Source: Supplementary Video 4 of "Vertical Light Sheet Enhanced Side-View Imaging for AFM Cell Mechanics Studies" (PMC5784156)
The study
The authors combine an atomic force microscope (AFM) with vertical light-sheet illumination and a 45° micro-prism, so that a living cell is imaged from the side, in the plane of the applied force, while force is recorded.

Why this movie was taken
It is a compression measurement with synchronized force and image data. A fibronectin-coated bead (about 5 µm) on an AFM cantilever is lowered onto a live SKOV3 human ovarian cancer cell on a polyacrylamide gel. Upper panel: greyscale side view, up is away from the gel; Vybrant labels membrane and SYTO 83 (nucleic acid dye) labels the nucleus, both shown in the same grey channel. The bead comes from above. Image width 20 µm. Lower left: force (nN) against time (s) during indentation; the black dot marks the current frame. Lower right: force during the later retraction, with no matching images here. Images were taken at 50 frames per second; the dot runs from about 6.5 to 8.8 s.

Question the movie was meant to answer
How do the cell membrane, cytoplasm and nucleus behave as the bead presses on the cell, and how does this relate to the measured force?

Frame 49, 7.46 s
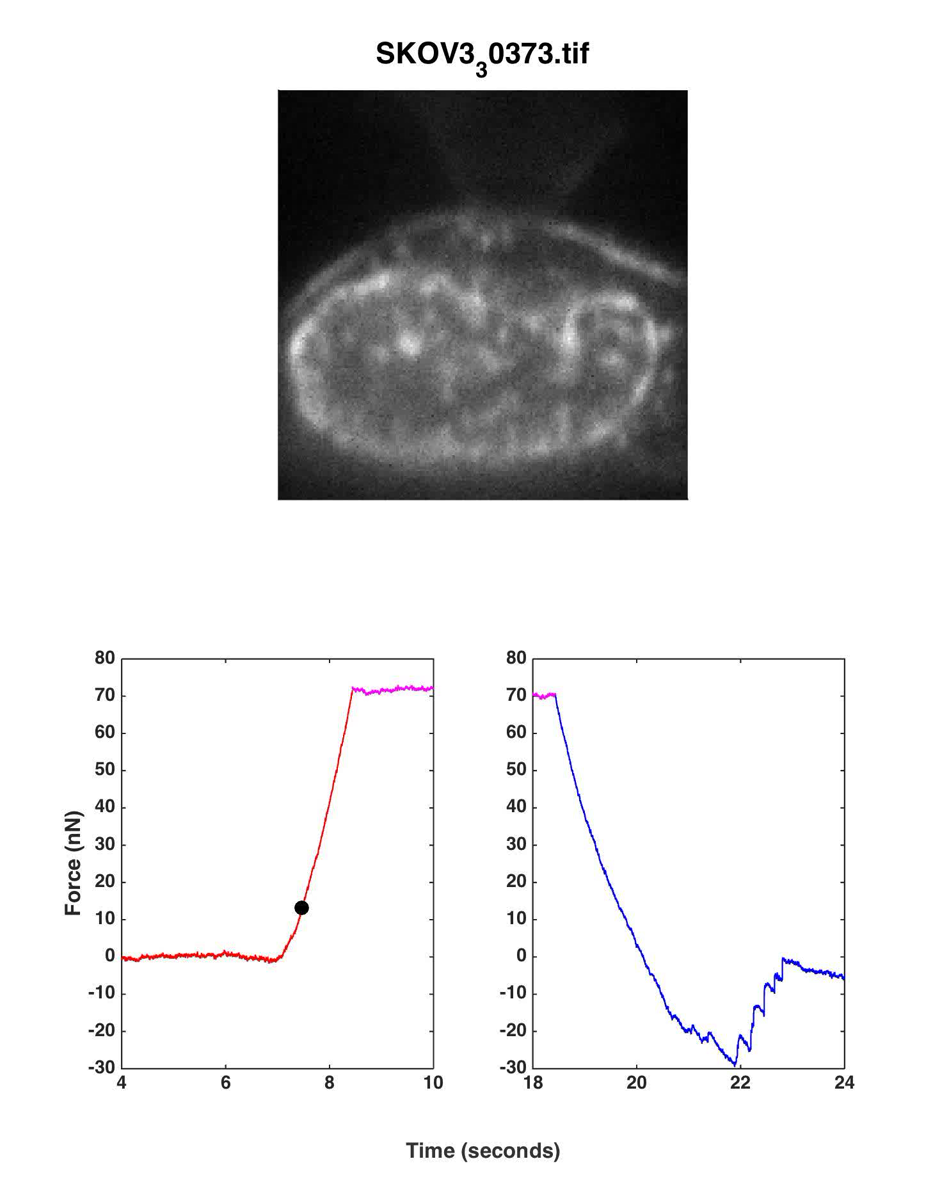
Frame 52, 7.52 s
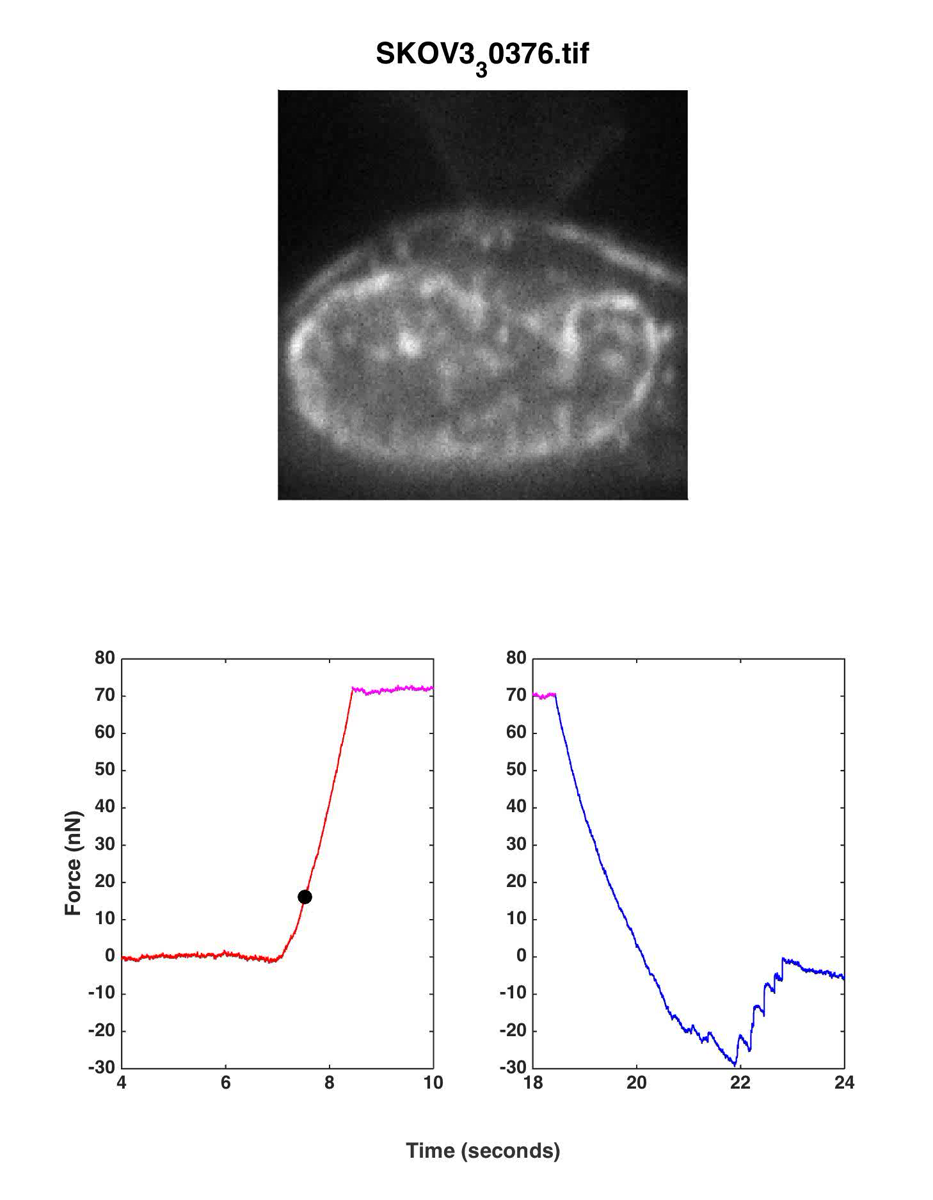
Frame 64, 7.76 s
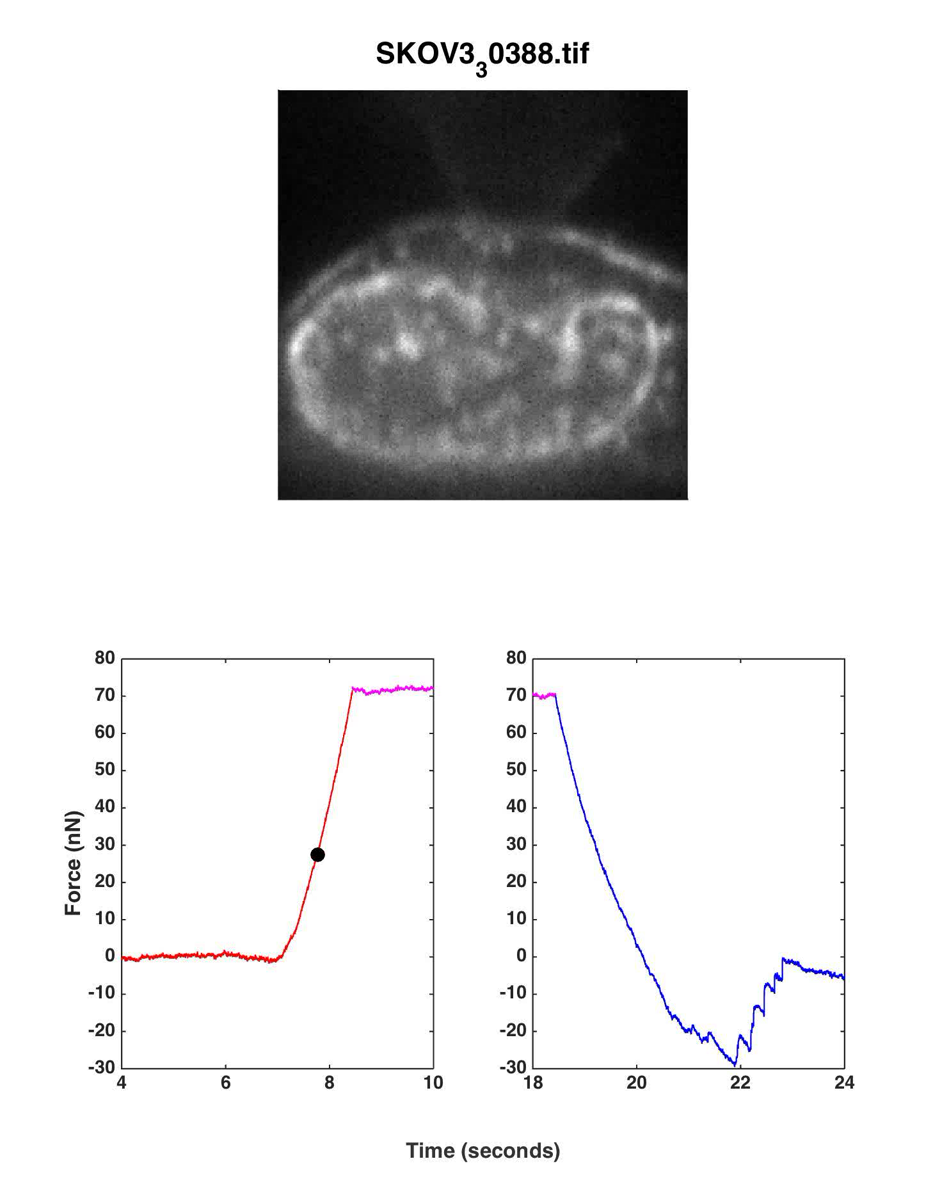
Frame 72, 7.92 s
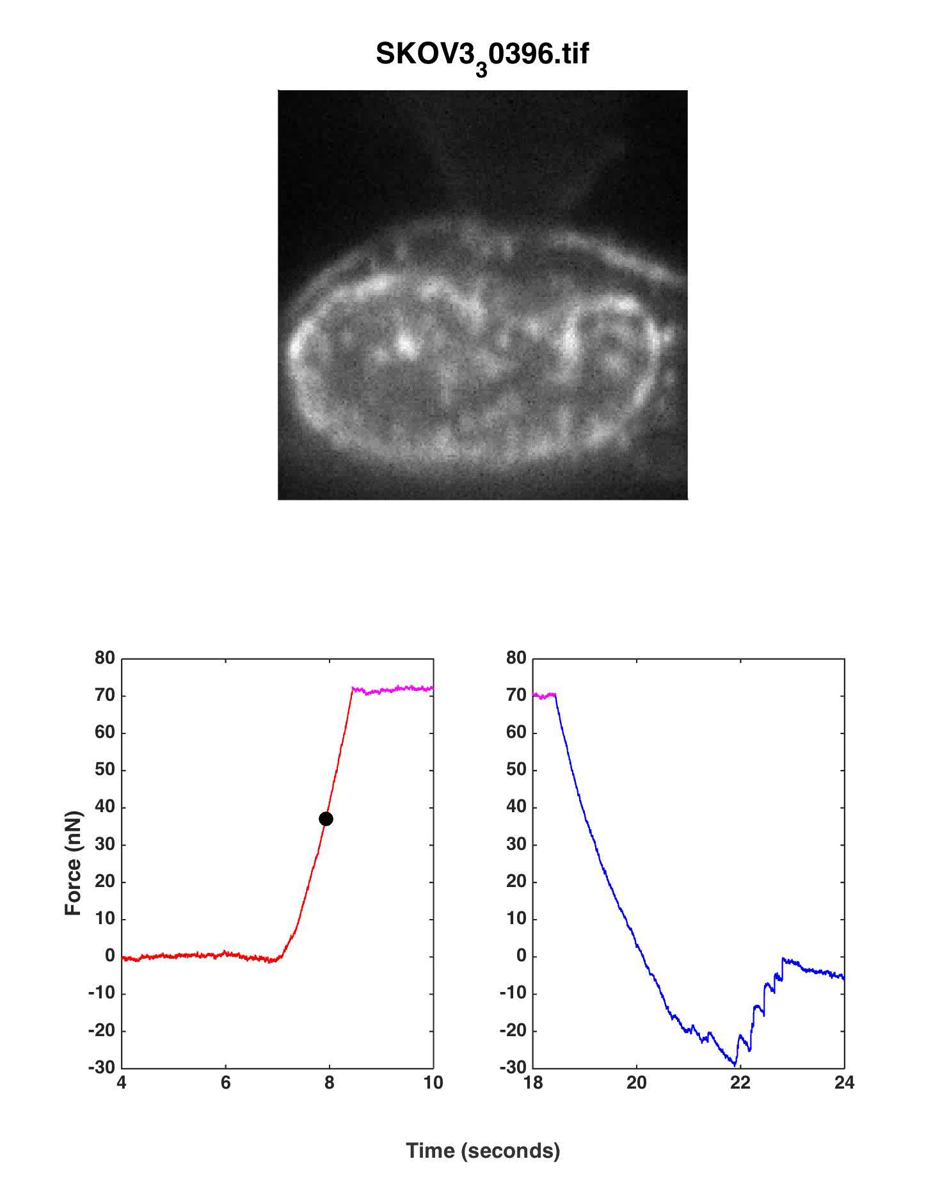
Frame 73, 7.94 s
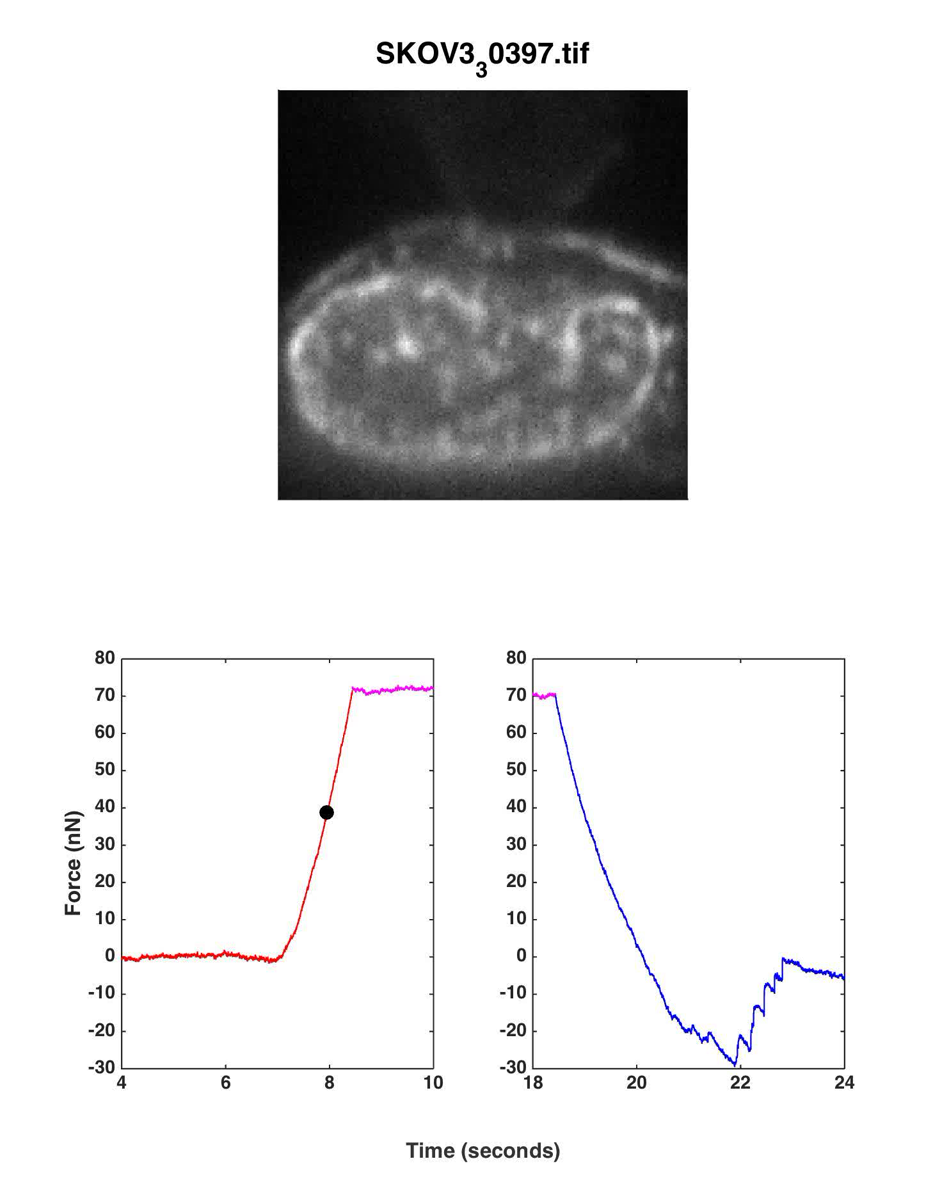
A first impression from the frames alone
A pre-existing nuclear fold deepens and opens under load. The fold floor sinks by about 0.75 µm, at least as much as the adjoining shoulder, while the two walls move apart by about 0.3 µm. Load on the shoulders might be expected to close a crease. Opening suggests that pressurised cytoplasm wedges into it, or that the whole nucleus spreads. A fold acting as a hinge could let the nucleus deform with little lamina stretch and may make a folded nucleus softer than a smooth one; this is inference.

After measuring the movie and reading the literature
Pressed nucleus dents and spreads at its fold
In one cancer cell, a groove already present in the nucleus sinks about 0.8 µm and its sides part by about 0.25 µm when a bead presses directly above it, and the limited comparisons available point to ordinary denting and sideways spreading under the bead rather than a crease unfolding like a hinge.

What could not be tested comes first. There is one loading event with the bead over a nuclear fold, in one cell and one plane. No repeat, 3D data, lamin label or pressure measurement exists, so mechanism is inferred.

The observation holds in that one event. The nucleus has a broad groove between a large body and a small lobe. As the bead presses, the groove floor sinks 0.71-0.77 µm, the adjoining shoulder 0.64 µm and the lobe top 0.42 µm. The floor deepens 0.25 µm relative to its shoulders. The walls part by 0.25 µm, 5.5%, against noise of 0.014 µm; 14 of 15 template choices agree.

The stated refutation, uniform widening, fails: the whole nucleus widens only 1.8%. But the bead sits over the groove, where any soft body should dent and spread most. Between the same two columns, widening is 5-7% at groove level and under 2% near the base, although it dips and rises in between. So strain weakens with depth overall, without a clean profile.

Video 5 offers one off-fold comparison. The span beside the bead widens 4.3-5.8%, as much as over the fold in the main movie, while the groove span changes by -0.2 to -1.5% and the groove becomes shallower. This suggests that strain follows the bead. It is an imperfect control: the bead pushes down one rim of the groove, part of the groove widens 2.5-3.7%, and the movie shows unloading with adhesion. In video 3 one nucleus, convex under the bead, acquires a dent that vanishes on release.

The hinge proposal is not supported in the plane. The fold angle sharpens by 4-5° and its landmark contour grows no less than its chord. The right wall shifts equally at three heights. Fine wrinkles might still unfold unseen, and envelope stretch cannot be measured. Cytoplasmic wedging has no positive evidence but is not excluded; widening well below the floor argues against it as the whole account. Plane change may contribute at the left wall, where matching is poorer.

The source plots the sinking as nuclear compression on a strip through the groove and shows recovery, but its text never mentions a nuclear fold. Local nuclear dents around narrow objects and shape change through stored folds are known. What is left is a small sideways measurement in one event. It is real, but most likely ordinary indentation landing on an existing groove; whether folded nuclei are softer remains untested.

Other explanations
1. Hinge or unfolding without envelope stretch, about 6%. For: the two bodies rotate oppositely (+1.0°, -1.6°); deflected wrinkles below resolution could still unfold. Against: rotation is in the closing sense, the angle sharpens, in-plane contour grows no less than the chord, and the right wall shifts equally at three heights (0.124, 0.126, 0.123 µm).
2. Pressurised cytoplasm wedging the fold, about 6%. For: cytoplasm lies between bead and fold, and widening is largest at groove level (5-7%). Against: widening continues well below the floor (3.9-5.4% mid-nucleus); pressure was not measured, so not excluded.
3. Uniform nuclear widening, about 3%. Against: 5.5% against 1.8%.
4. Tilt or motion through the ~1 µm sheet as main cause, about 10%. For: left-wall correlation only 0.87-0.95 and some unsteady depth values. Against: smooth rise with load, right wall 0.99, equal dimming.

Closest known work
Nearest opened: PMC5784156, the source. Same assay and apparently the same cell; vertical compression on a strip through the groove is plotted. Left as new: only the 0.25 µm sideways parting and 0.25 µm relative deepening of the groove, in 1 event.
PMC9376816 (passages opened): nuclei form deep local dents around microposts, and fast microneedle indentation gives kidney-bean shapes. Differs: new dents, no pre-existing fold under a bead.
PMC10308086 (passages opened): excess lamina area in folds lets nuclei change shape without stretch, including deep indentations. Same idea as the hinge proposal; differs because the in-plane contour here is not conserved.
PMC13378562 (passages opened): wrinkled ovarian cancer nuclei; not a single fold under a probe.
PMC7234992 (opened): passages returned do not cover this.
PMC6870954 and PMC7521857 could not be opened, so closer work may exist.

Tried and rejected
- Optical-flow strain maps were banded and noisy; only displacement trends are used.
- A shallower left-slope landmark gave 0.42 µm separation and one template 0.56 µm, with a late jump; treated as feature switching.
- My first claim of a steady depth fall compared unlike spans. The like-for-like test gave a non-monotonic profile, and the claim was narrowed.
- A 15.6% strain over 11 px in video 5 is too short a span to rely on; not used.
- Automatic bead axis in video 5 failed; position is by eye.
- First video 5 crop was wrong and redone. Its µm scale is estimated, so pixels and percentages are quoted.
- Video 3 internal pattern changes on loading, so outlines only.
- Sparse in-plane contour cannot measure lamina stretch.

